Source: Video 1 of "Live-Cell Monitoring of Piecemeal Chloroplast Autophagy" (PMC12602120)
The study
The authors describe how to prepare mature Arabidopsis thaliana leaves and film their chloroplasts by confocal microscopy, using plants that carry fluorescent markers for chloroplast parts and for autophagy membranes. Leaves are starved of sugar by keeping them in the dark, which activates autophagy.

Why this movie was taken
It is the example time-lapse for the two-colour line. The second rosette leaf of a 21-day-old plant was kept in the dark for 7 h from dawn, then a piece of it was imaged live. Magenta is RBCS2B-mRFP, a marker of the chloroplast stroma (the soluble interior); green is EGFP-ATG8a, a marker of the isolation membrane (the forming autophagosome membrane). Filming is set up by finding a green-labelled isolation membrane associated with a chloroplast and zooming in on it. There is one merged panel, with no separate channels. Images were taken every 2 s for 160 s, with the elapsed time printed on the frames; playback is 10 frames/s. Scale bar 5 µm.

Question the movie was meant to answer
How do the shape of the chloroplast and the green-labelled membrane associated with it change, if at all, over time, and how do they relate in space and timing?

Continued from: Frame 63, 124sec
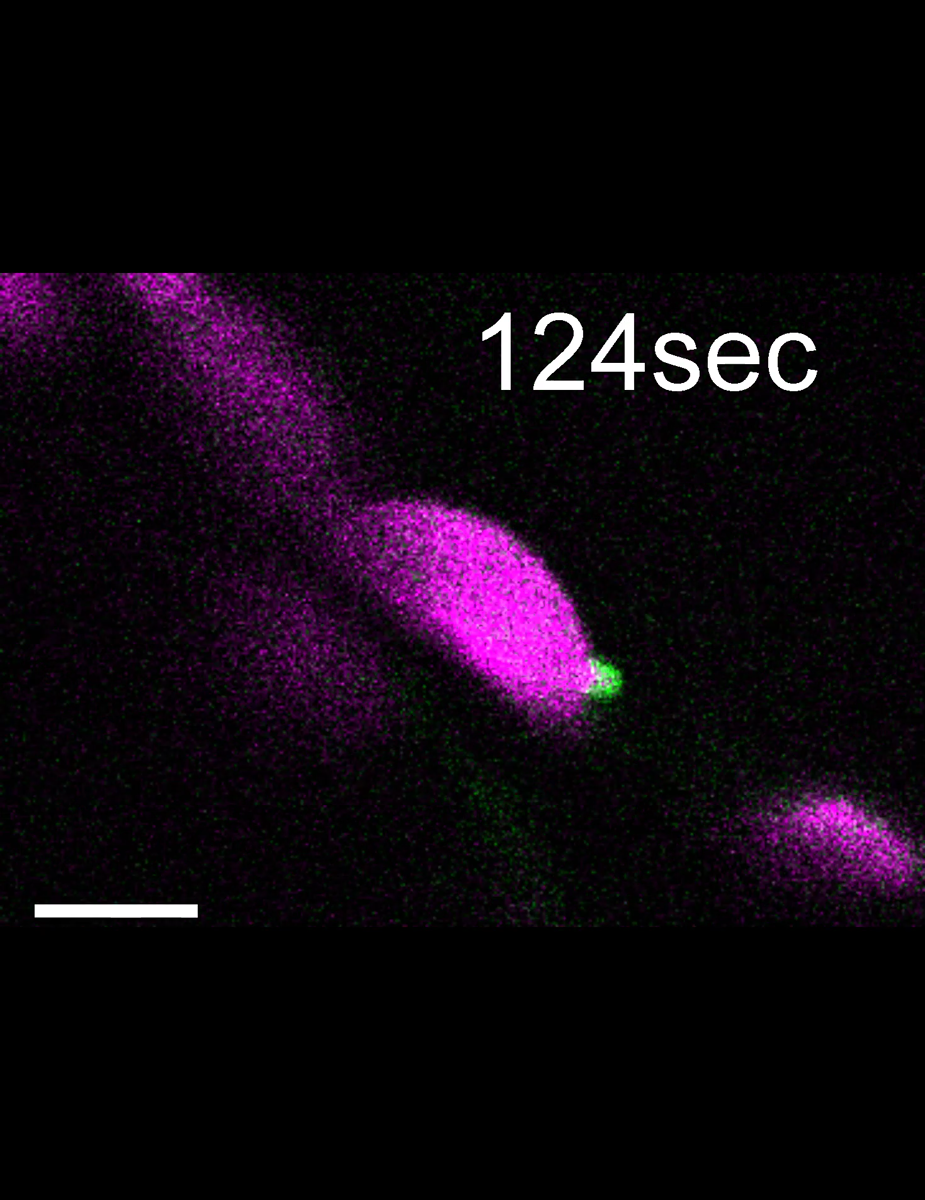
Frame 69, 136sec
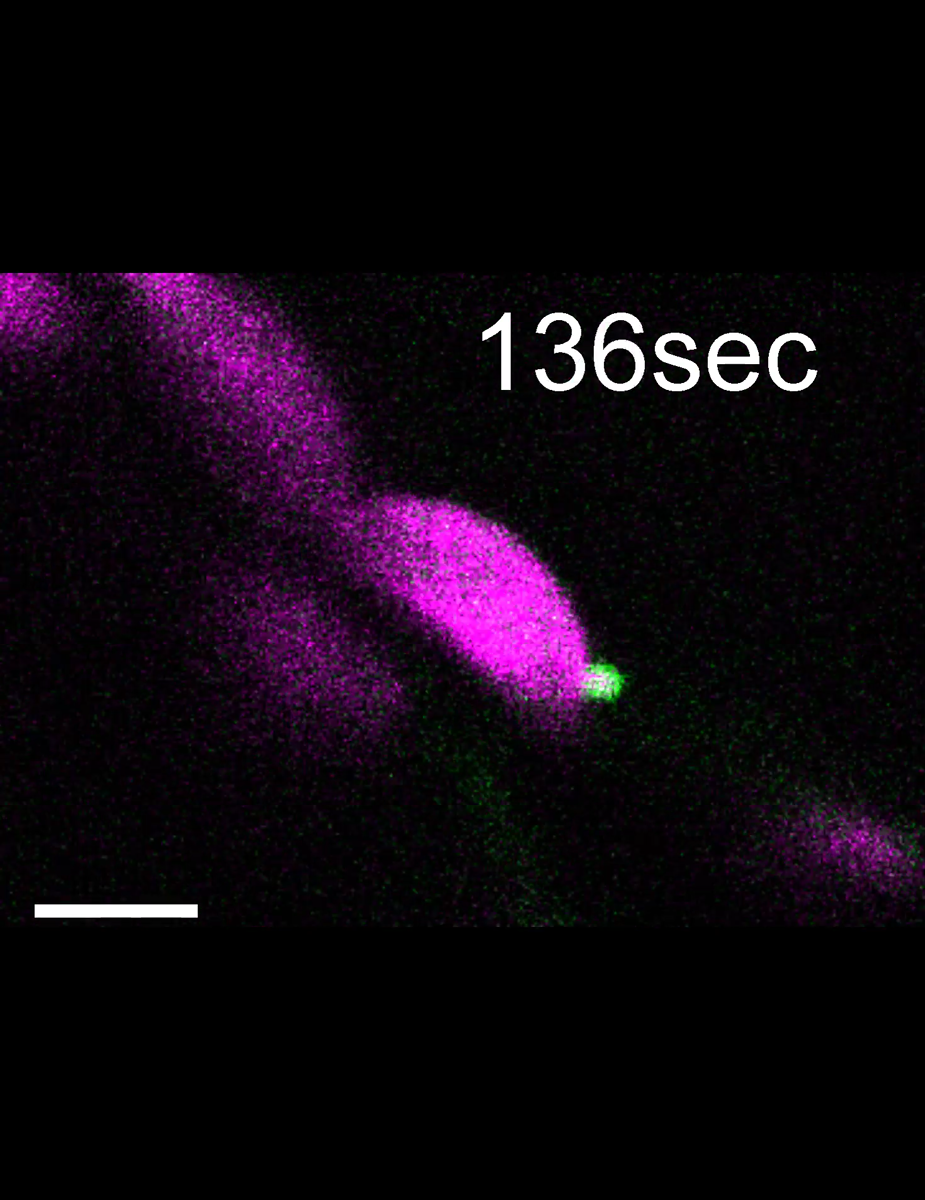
The isolation membrane now appears to wrap most of a small, stroma-filled bud, the best evidence so far that it is capturing chloroplast material. Until about 124 s EGFP-ATG8a left a notch on the side facing the chloroplast; between about 126 and 136 s that notch fills, and the inner side comes close to the brightness of the outer side. By 134–136 s, RBCS2B-mRFP has spread from the cap's base through the core of the knob. The knob is rounder, about 1.2–1.3 µm across. In other work, stroma-containing chloroplast buds are about 0.5–1.5 µm in diameter (PMC11542923).

The RBCS2B-mRFP core is joined to the parent by a stalk of stroma about 0.8 µm wide, nearly as wide as the core itself. So the bud is still connected, and neither a tight neck nor a gap is present. The cap dims around 126–130 s and then brightens, while the neighbouring chloroplast fades from about 130 s and the one at the opposite end brightens. The tissue has therefore probably tilted or shifted in focus, which may have brought the bud's middle into view rather than filled it with stroma just now, and may also have sharpened the apparent wrapping.

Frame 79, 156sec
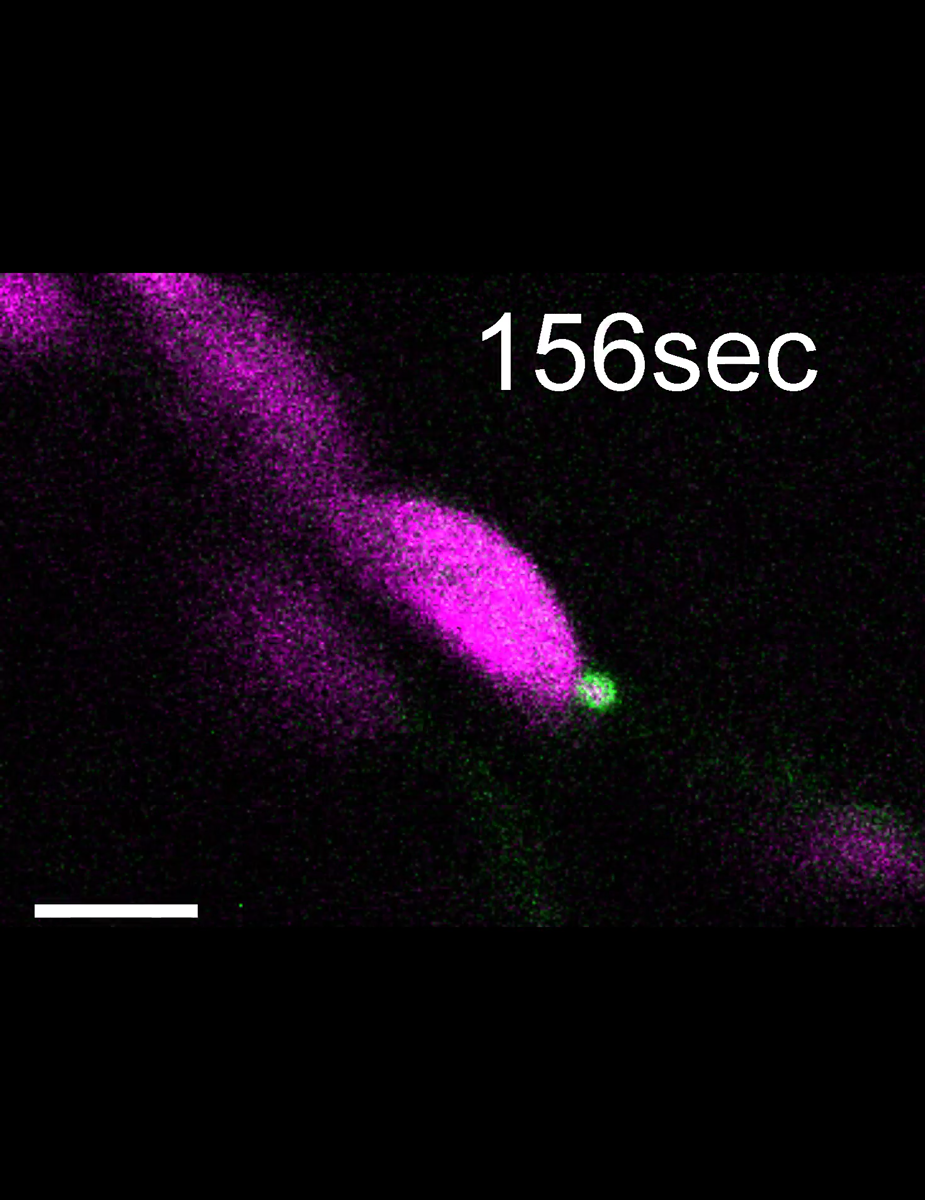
The isolation membrane now encircles the stromal bud almost completely in this optical section, and the stroma joining bud to parent narrows to a waist. EGFP-ATG8a stays nearly as strong on the chloroplast-facing side as on the outer side through these 20 s, and from about 142 s a faint ring around an RBCS2B-mRFP core can at times be made out. The body stays about 1.2–1.3 µm across, so the membrane seems to be holding existing cargo rather than the bud still swelling. A focal plane passing closer to the bud's middle would also sharpen the ring, but a stroma-filled core inside ATG8a-labelled membrane is hard to explain by surface contact alone.

The RBCS2B-mRFP stalk, about 0.8 µm wide at 136–140 s, is about 0.65 µm at 142–146 s and 0.5 µm at 148–152 s, and it is dimmer than the bud beyond it. Until 148 s the chloroplast flank draws back about 0.2 µm while the bud stays put, as if the connection lengthens; later the two shift together, so the bud is still attached or tethered. A waist this narrow is near the resolution limit, and the slight tilt of the organelle may contribute. Stromal signal still bridges it, so neither scission nor release of a Rubisco-containing body is shown. The parent keeps its lens shape, supporting piecemeal removal of stroma.

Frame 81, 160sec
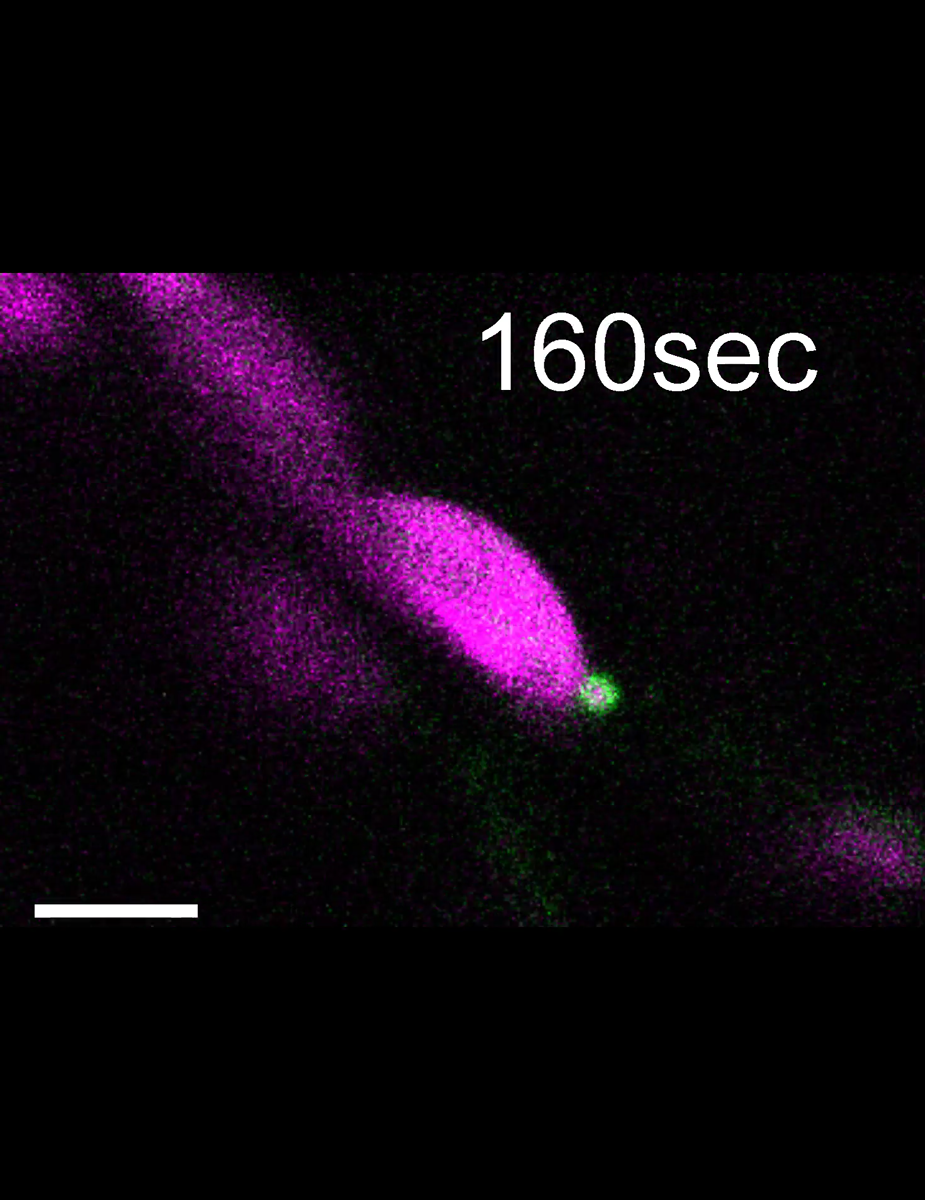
The isolation membrane still encircles the stromal bud at the chloroplast tip, and the last 4 s bring no visible scission. The EGFP-ATG8a rim keeps its RBCS2B-mRFP core and its diameter of about 1.2 µm through 160 s, so the near-closed form is not a single-frame flicker. Bud and tip shift together by only about 0.1–0.2 µm, and weak stromal signal still bridges them, which leaves the bud attached or closely tethered.

Over the whole movie, the membrane was docked first, as a flat crescent on a smooth edge. A local bulge became apparent from about 62–72 s, the membrane's notch toward the chloroplast closed by about 136 s, and the stalk narrowed to a waist by about 150 s. The same order, docking then protrusion, has been reported in other starved Arabidopsis leaves (PMC11542923). It fits membrane growth and budding proceeding together at one site, though it cannot show whether the membrane pulls the bud out or follows it. The parent stays a lens; its section is about one-eighth smaller, but most of that change came around 46–58 s as it turned, before the bulge, so it is probably tilt rather than stroma lost to the bud. That is as expected if starvation here recycles a little stroma and spares the organelle. Release and delivery to the vacuole would lie beyond this recording.

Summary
In a sugar-starved leaf cell, autophagy can recycle Rubisco-rich stroma by taking small pieces of a chloroplast and sparing the rest. Here an isolation membrane, marked by EGFP-ATG8a, was already docked near one chloroplast tip at 0 s. It stayed a crescent about 1.5–1.7 µm long on a nearly smooth edge until about 52 s, moving with the organelle as if tethered. Between 62 and 72 s it became a small dome over a stromal bulge. By 92–104 s a knob about 1 µm across projected from the edge, and it persisted while organelle and membrane shifted back and forth together. Between about 126 and 136 s EGFP-ATG8a spread over the side facing the chloroplast, around a core of RBCS2B-mRFP, and the body stayed about 1.2–1.3 µm across to 160 s. The stroma joining bud to parent narrowed from about 0.8 to 0.5 µm by 150 s. The parent kept its lens shape and remained connected to the bud, so scission, release and vacuolar delivery were not seen. A focus shift near 130–136 s may have exaggerated some steps.

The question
The movie answers this partly, and fairly clearly for space and order. The chloroplast deforms locally only where the membrane is docked, while the membrane changes from crescent (0–52 s) to dome (72–92 s) to near-complete wrapping of stroma (136–160 s). Its outer face stands about 0.5–0.7 µm farther from the flank late in the movie than at the start. Docking precedes visible budding, after which bud and membrane change together within about 90 s, and a stromal waist appears once the membrane surrounds most of the bud. The same order of docking and then protrusion is reported from other recordings of starved Arabidopsis leaves (PMC11542923). Frames at 0, 52, 92, 136 and 150 s show this best. A single optical plane cannot establish full closure, and the waist is too near the resolution limit to tell a thin neck from a fresh cut. Nor can one event without perturbation show whether the membrane drives budding or follows a change in the envelope. How docking began lies before the recording.

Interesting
1. The membrane may expand as it curves. A disc 1.5 µm wide has an area near 1.8 µm², whereas a sphere 1.2 µm across needs about 4.5 µm², which would mean lipid supply within roughly 90 s. However, total EGFP-ATG8a in the section rises only about 20% from start to peak, so existing ATG8 may spread over new membrane, or the crescent may have been deeper than it looked. Confidence is low, also because the crescent was partly saturated. Fast volumetric imaging of EGFP-ATG8a, with an ATG2 or ATG9 marker, would test it.

2. A waist forms after the membrane has wrapped most of the bud. Something may cut the stalk from outside as the membrane's mouth narrows. The chloroplast-division protein DRP5B is not required for such fragmentation, and the machinery is unknown (PMC11542923). I am fairly confident of the narrowing, less so that it leads to scission here. Longer recordings with envelope markers, in the same mutants, would test it.

3. A second EGFP-ATG8a body appears at about 58–60 s and runs along the neighbouring chloroplast at about 0.3–0.4 µm/s, then slows to about 0.05 µm/s at its far tip, without a visible bud. It could be a finished autophagosome or a membrane seeking a site; its overlap with the neighbour hides whether it carries stroma. Confidence in its identity is low. Wider-field tracking with a cargo marker, and actin disruption, would help separate these.

